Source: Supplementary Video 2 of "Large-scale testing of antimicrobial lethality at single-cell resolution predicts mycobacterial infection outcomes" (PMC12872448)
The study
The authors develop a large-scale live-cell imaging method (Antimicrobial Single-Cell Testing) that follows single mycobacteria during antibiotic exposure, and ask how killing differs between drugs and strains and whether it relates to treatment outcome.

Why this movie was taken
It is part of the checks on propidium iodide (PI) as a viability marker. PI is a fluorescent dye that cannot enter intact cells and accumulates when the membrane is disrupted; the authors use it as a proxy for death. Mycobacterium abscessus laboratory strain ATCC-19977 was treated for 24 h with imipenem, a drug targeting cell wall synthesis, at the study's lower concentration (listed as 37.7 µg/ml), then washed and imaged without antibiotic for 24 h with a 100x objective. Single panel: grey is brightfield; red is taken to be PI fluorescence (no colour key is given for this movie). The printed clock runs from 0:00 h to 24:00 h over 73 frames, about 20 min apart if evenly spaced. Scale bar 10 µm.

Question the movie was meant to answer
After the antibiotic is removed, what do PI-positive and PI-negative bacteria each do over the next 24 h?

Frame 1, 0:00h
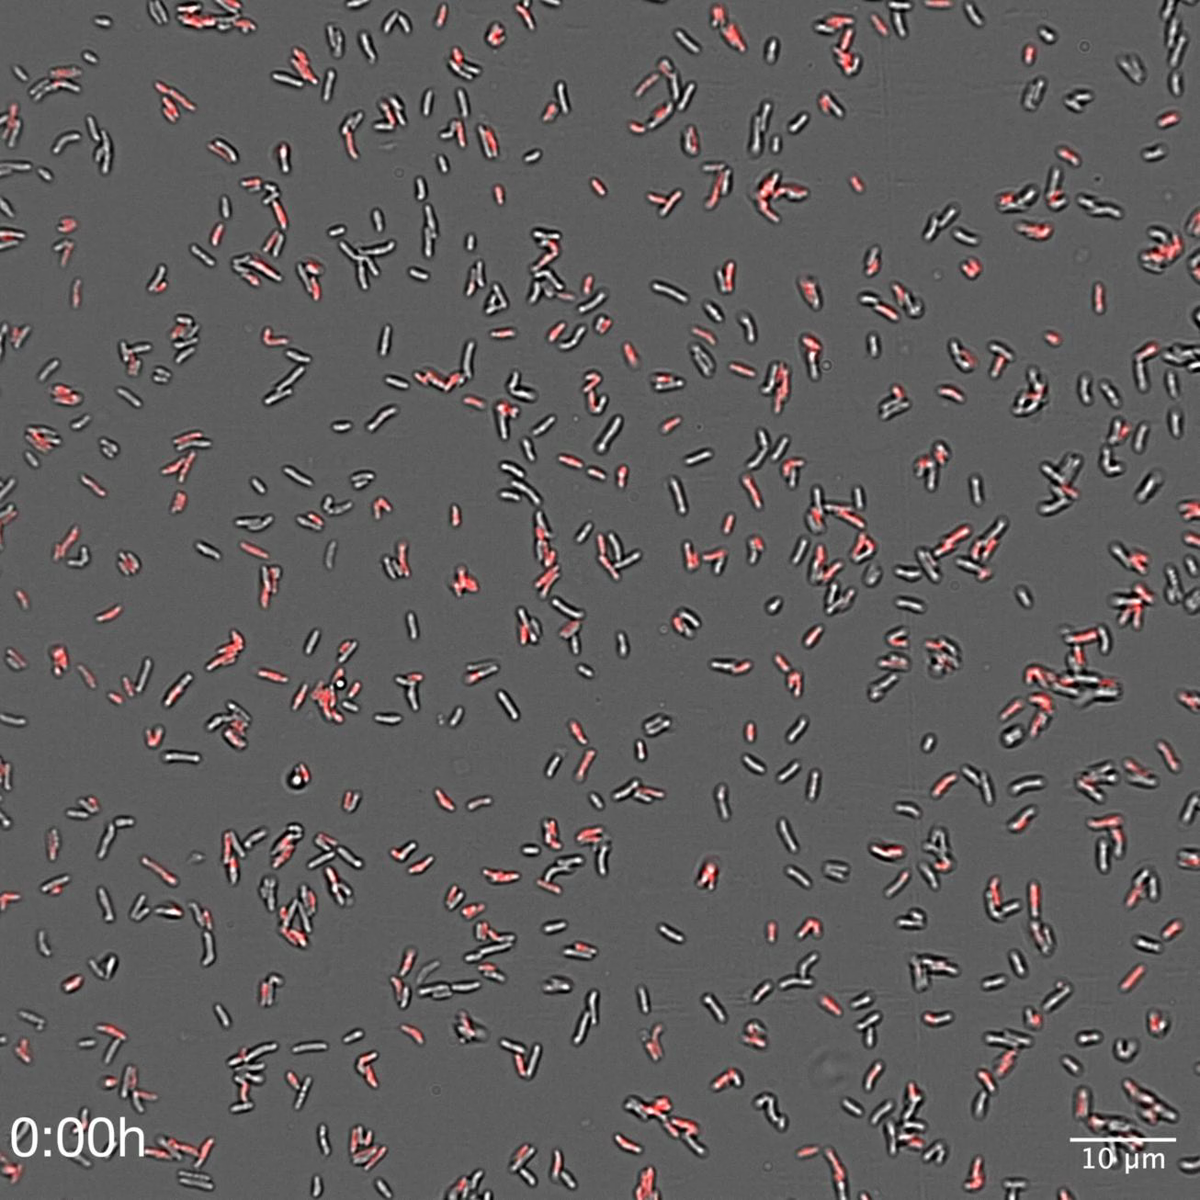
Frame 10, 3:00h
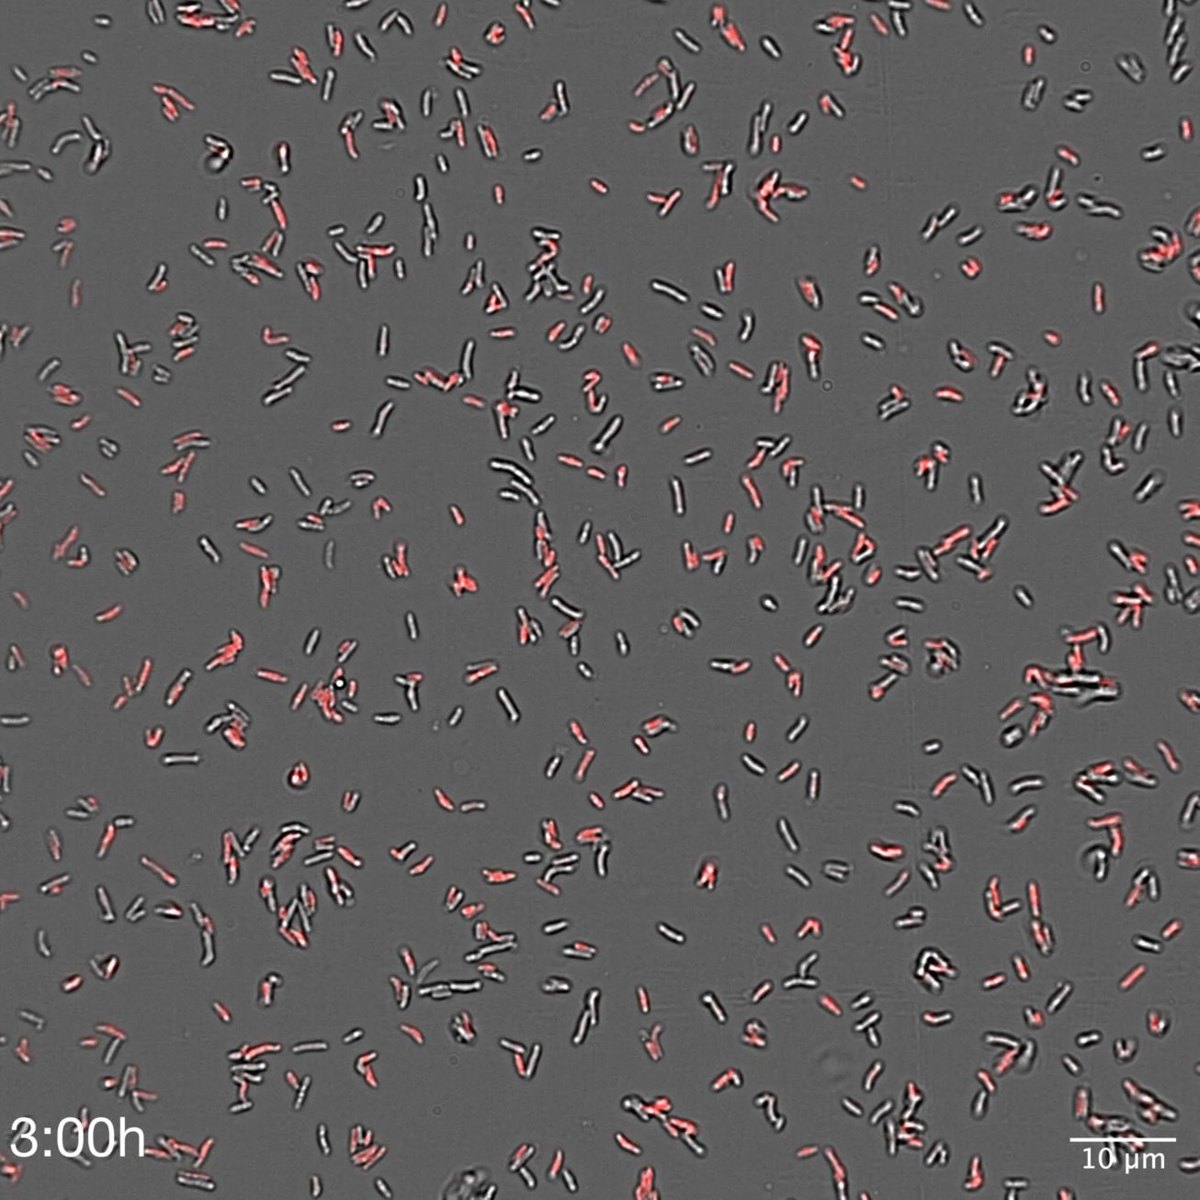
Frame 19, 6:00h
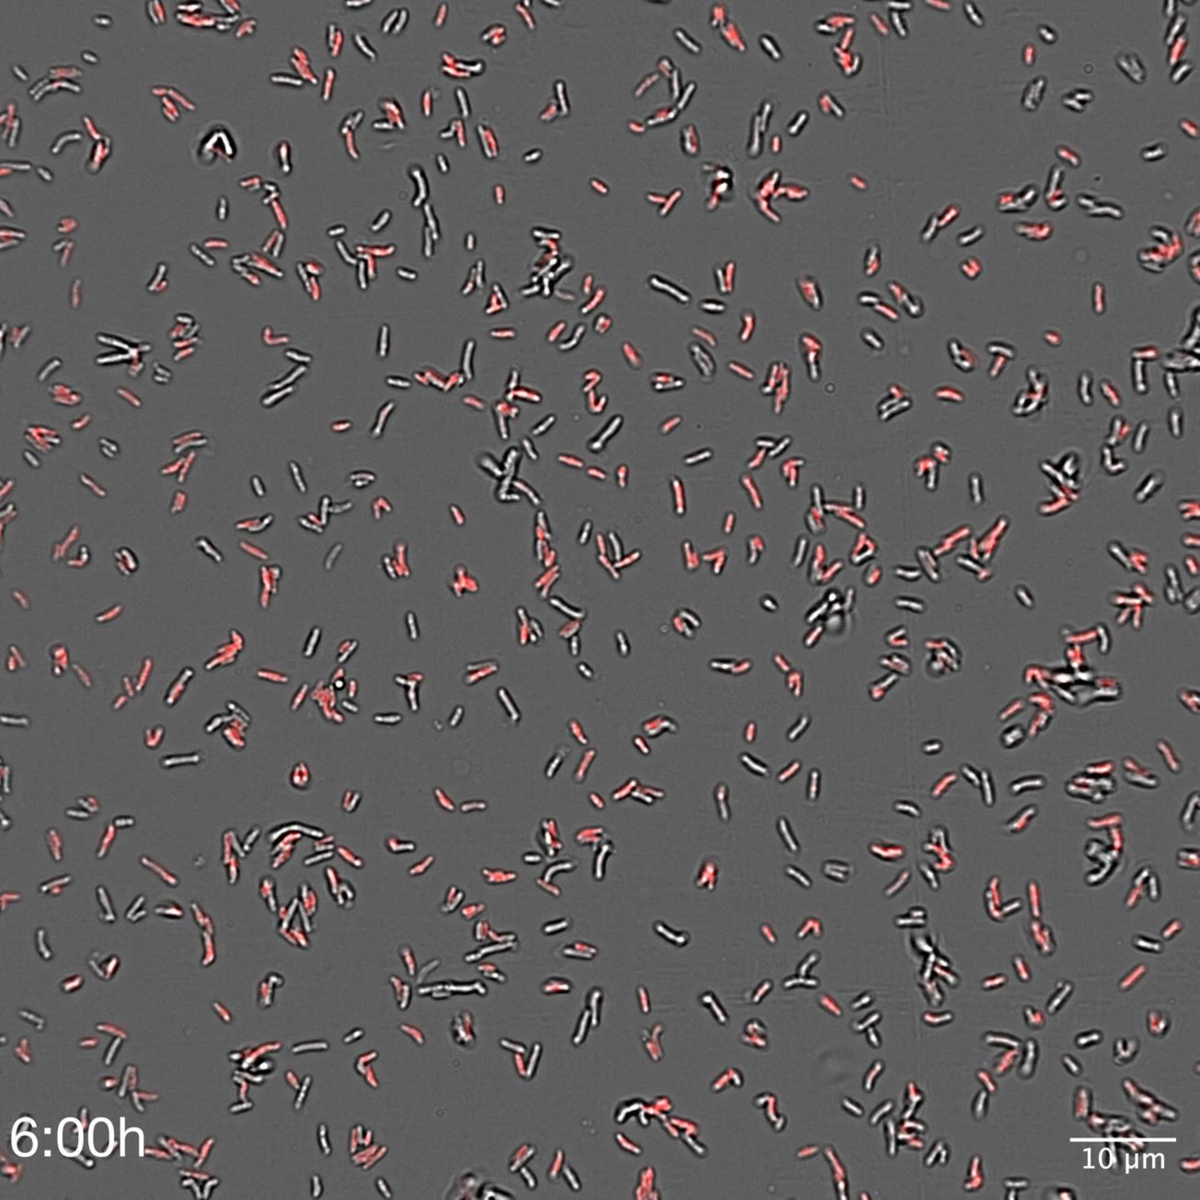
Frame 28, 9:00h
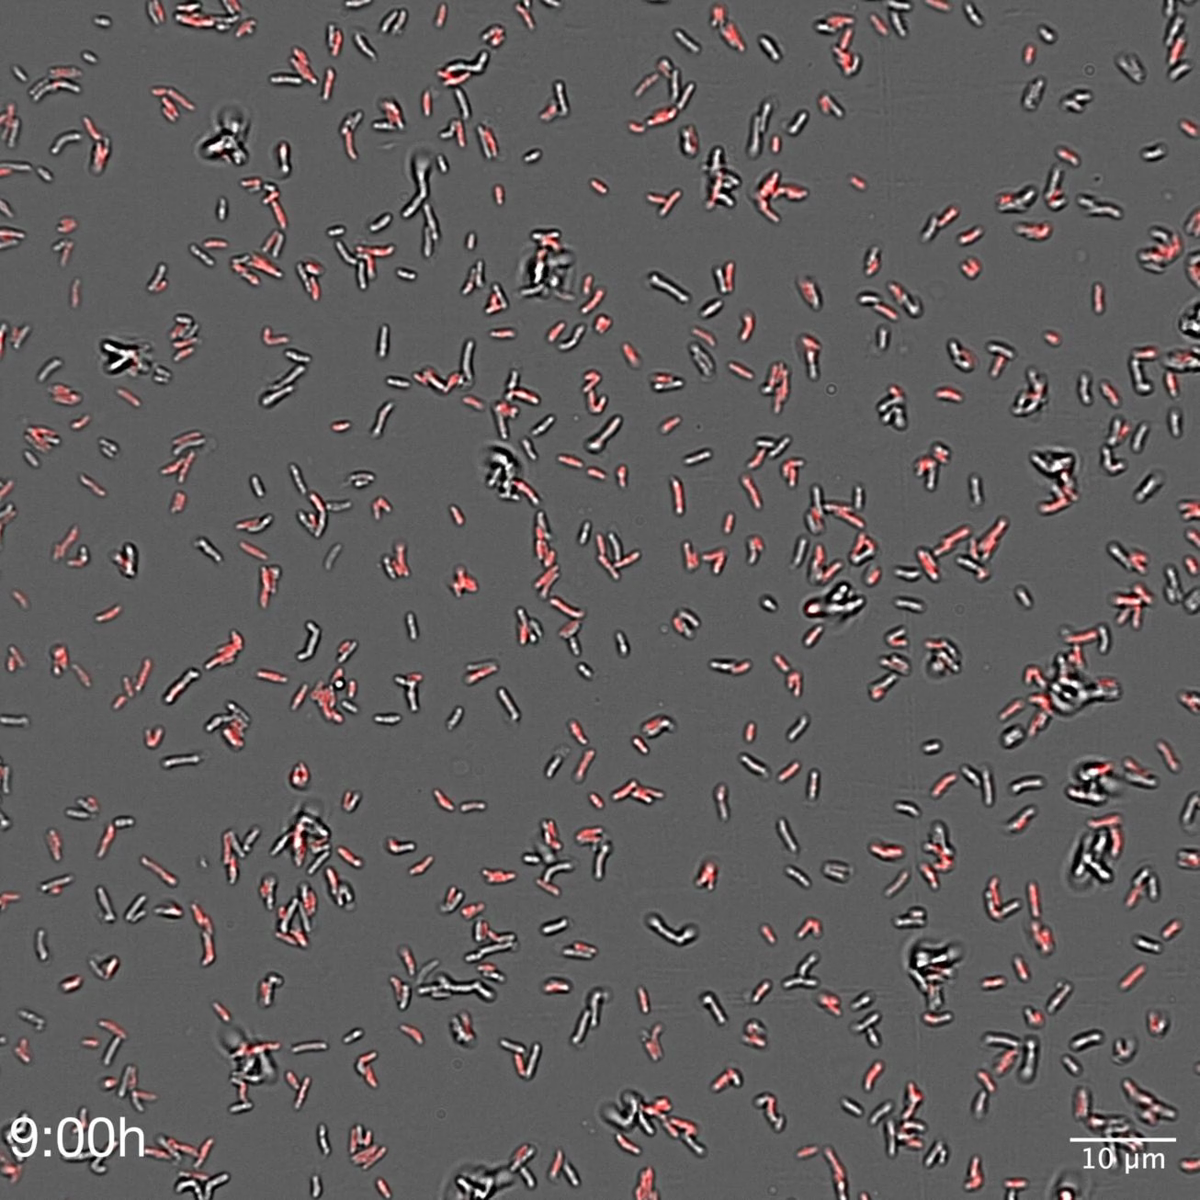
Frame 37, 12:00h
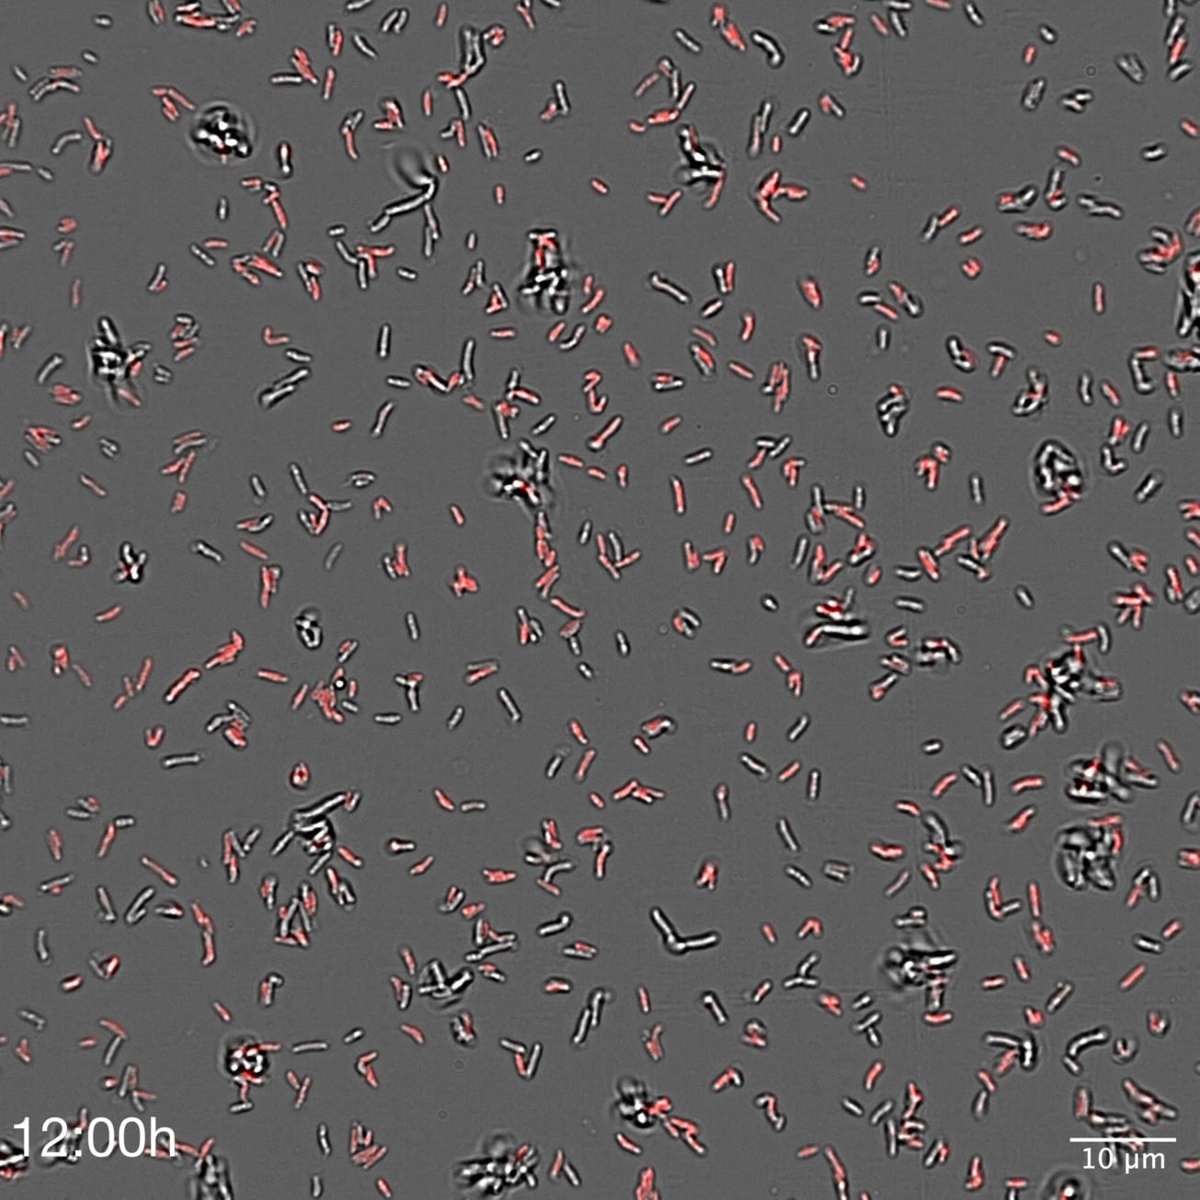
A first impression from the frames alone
Regrowth seems to arise mostly from multi-cell groups, often mixed with PI-positive cells, rather than from single rods. Seen: in the enlarged region about seven of the eight growing microcolonies trace back to groups of two or more touching cells at washout, most including at least one PI-positive member. Only the bent-rod lineage at the region's edge clearly comes from an isolated cell. Across the field, the earlier tally gave only 4 founders plus 1 slow elongator among about 47 isolated dark rods. Inference: contact may favour survival through shared beta-lactamase, partial shielding from drug, nutrients released by dead neighbours, or a shared favourable lineage. The simplest alternative is statistical: a group holds several cells, so it has more chances to contain one survivor.

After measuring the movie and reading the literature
Grouped bacteria found more colonies because they outnumber singles
After imipenem is washed away, 24 of 32 traced regrowing lineages start in groups of touching bacteria, but most live-looking bacteria are in groups, and per bacterium grouped and isolated ones regrow at similar rates (about 6-11% against 8 of 107); whether touching a dead neighbour matters stays unresolved.

The question was whether Mycobacterium abscessus recovering from imipenem does so preferentially from groups of touching cells. What could not be tested comes first: there is one field, no second washout movie, no dispersed or beta-lactamase-deficient cells, and no record of whether cells touched during drug exposure.

I traced visible regrowing lineages back to washout. Of 32 interior founders, 24 begin inside groups and eight as isolated PI-negative rods. The head count is therefore real, but the first reader undercounted isolated founders and the isolated rods they came from (8 of 107), and at least one more single founder exists in the region it described.

The majority is what numbers alone predict. About 247-302 PI-negative cells lie in groups and 107 are isolated. Isolated cells regrew at 7.5% (interval 3.3-14.2%), grouped cells at 5.9-10.9% over twelve definitions, never significantly different (p = 0.32-0.99). If grouped cells behaved like isolated ones, 17.5-21.7 groups should regrow; 24 did, within the predicted 8-40. This matches the refuting result that the first reader named, although eight isolated events cannot exclude a moderate effect. Per object, groups regrow somewhat more often (p = 0.07-0.26), as expected if each holds several candidates.

One result goes against a purely statistical reading. Splitting groups by whether they contain a PI-positive cell, regrowth was 19 of 144 PI-negative cells in mixed groups against 5 of 106 in all-negative groups at a middle threshold (p = 0.013), and similar at two neighbouring thresholds. Against isolated rods alone the excess is weaker (p = 0.02-0.12). It vanishes at strict thresholds and in most area-based versions. Red light spreading onto live neighbours would create it; strict thresholds that relabel dim dead cells would hide it. I leave it unresolved and claim no mechanism.

The paper reports regrowth by PI status only. Its washout figure (Extended Data Fig. 2a) lists about 4% of PI-negative bacteria for imipenem; its Methods separate single cells from clumps and drop ambiguous objects. Fig. 1, Extended Data Fig. 1 and the supplement add nothing on contact. Tolerance of larger M. abscessus aggregates to other drugs and dead-cell signalling in swarms are published, but this movie does not demonstrate either.

Conclusion: the grouped majority, 24 of 32, is real and mostly a base-rate effect; a dead-neighbour effect is possible but not shown.

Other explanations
1) Contact in general protects (beta-lactamase, shielding, nutrients): about 10%. No per-cell excess; all-negative groups are, if anything, lower than isolated rods (3-5% vs 7.5% at the three lower thresholds with the 0.35 cut, not significant, p = 0.15-0.45). Cells may have been treated before plating, so contact at 0:00 h need not mean contact during drug.
2) Contact with PI-positive (dead) cells: unresolved, about 20-25%. FOR: with whole-cell counts and a 0.35 red-area cut, mixed groups regrew 21 of 136, 19 of 144 and 18 of 146 PI-negative cells at PI thresholds 10, 20, 35, against 3 of 101, 5 of 106 and 6 of 137 in all-negative groups (p = 0.0004, 0.013, 0.009); against all cells without a PI-positive neighbour p = 0.0006-0.013; against isolated rods alone p = 0.02-0.12. AGAINST: at threshold 35 with the 0.6 cut (7 of 103 vs 17 of 268, p = 0.85) and at threshold 50 (11 of 115 vs 13 of 232, p = 0.17; 2 of 56 vs 22 of 376, p = 0.47) it is gone, and by area it is significant only at threshold 10 (p = 0.017; then 0.13, 0.57, and reversed at 50, p = 0.14). This is not a clean refutation: strict cuts also relabel dim PI-positive cells as negative. Red bleed would remove live cells from the mixed denominator and inflate it. Post hoc, uncorrected.
3) Shared lineage: history before washout is absent; not testable.
4) Earlier start in groups: median onset frame 13.5-22.5 vs 22-29.5, p = 0.17-0.31 automatic and 0.37 visual; 11 of 99 non-regrowing controls also triggered the detector before frame 40.

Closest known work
Nearest opened: PMC12872448 (the source): same movie, regrowth by PI class only; its imipenem rate of about 4% lies inside my isolated-rod interval of 3.3-14.2%. Left as new: only the contact comparison, which is null overall. PMC5826145 (opened, passages): M. abscessus biofilm-like aggregates tolerate amikacin, azithromycin, peroxide and acid better than planktonic cells; bulk aggregates, and imipenem was not in the passages returned. PMC7438516 (opened, passages): killed cells release AcrA, raising antibiotic survival in swarms; other organisms, no mycobacteria in the passages read. PMC8902688 (abstract only): lysate can promote or inhibit live E. coli. PMC10128016 (abstract only): theory of collective resistance by drug degradation. In the searches I ran no listed paper compares per-cell regrowth of isolated and touching mycobacteria after beta-lactam washout.

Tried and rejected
First isolated-rod filter (51 isolated) sent long single rods to 'group'; replaced after viewing the overlay. Doublet (1012,735) was misfiled as isolated; corrected. General contact effect: not found. Dead-neighbour effect: neither established nor excluded. Earlier start in groups: not significant. Larger isolated survivors: no clear difference (regrowers 95-149 px; non-regrowers' interquartile range 77-119 px). Lateral drift: excluded.

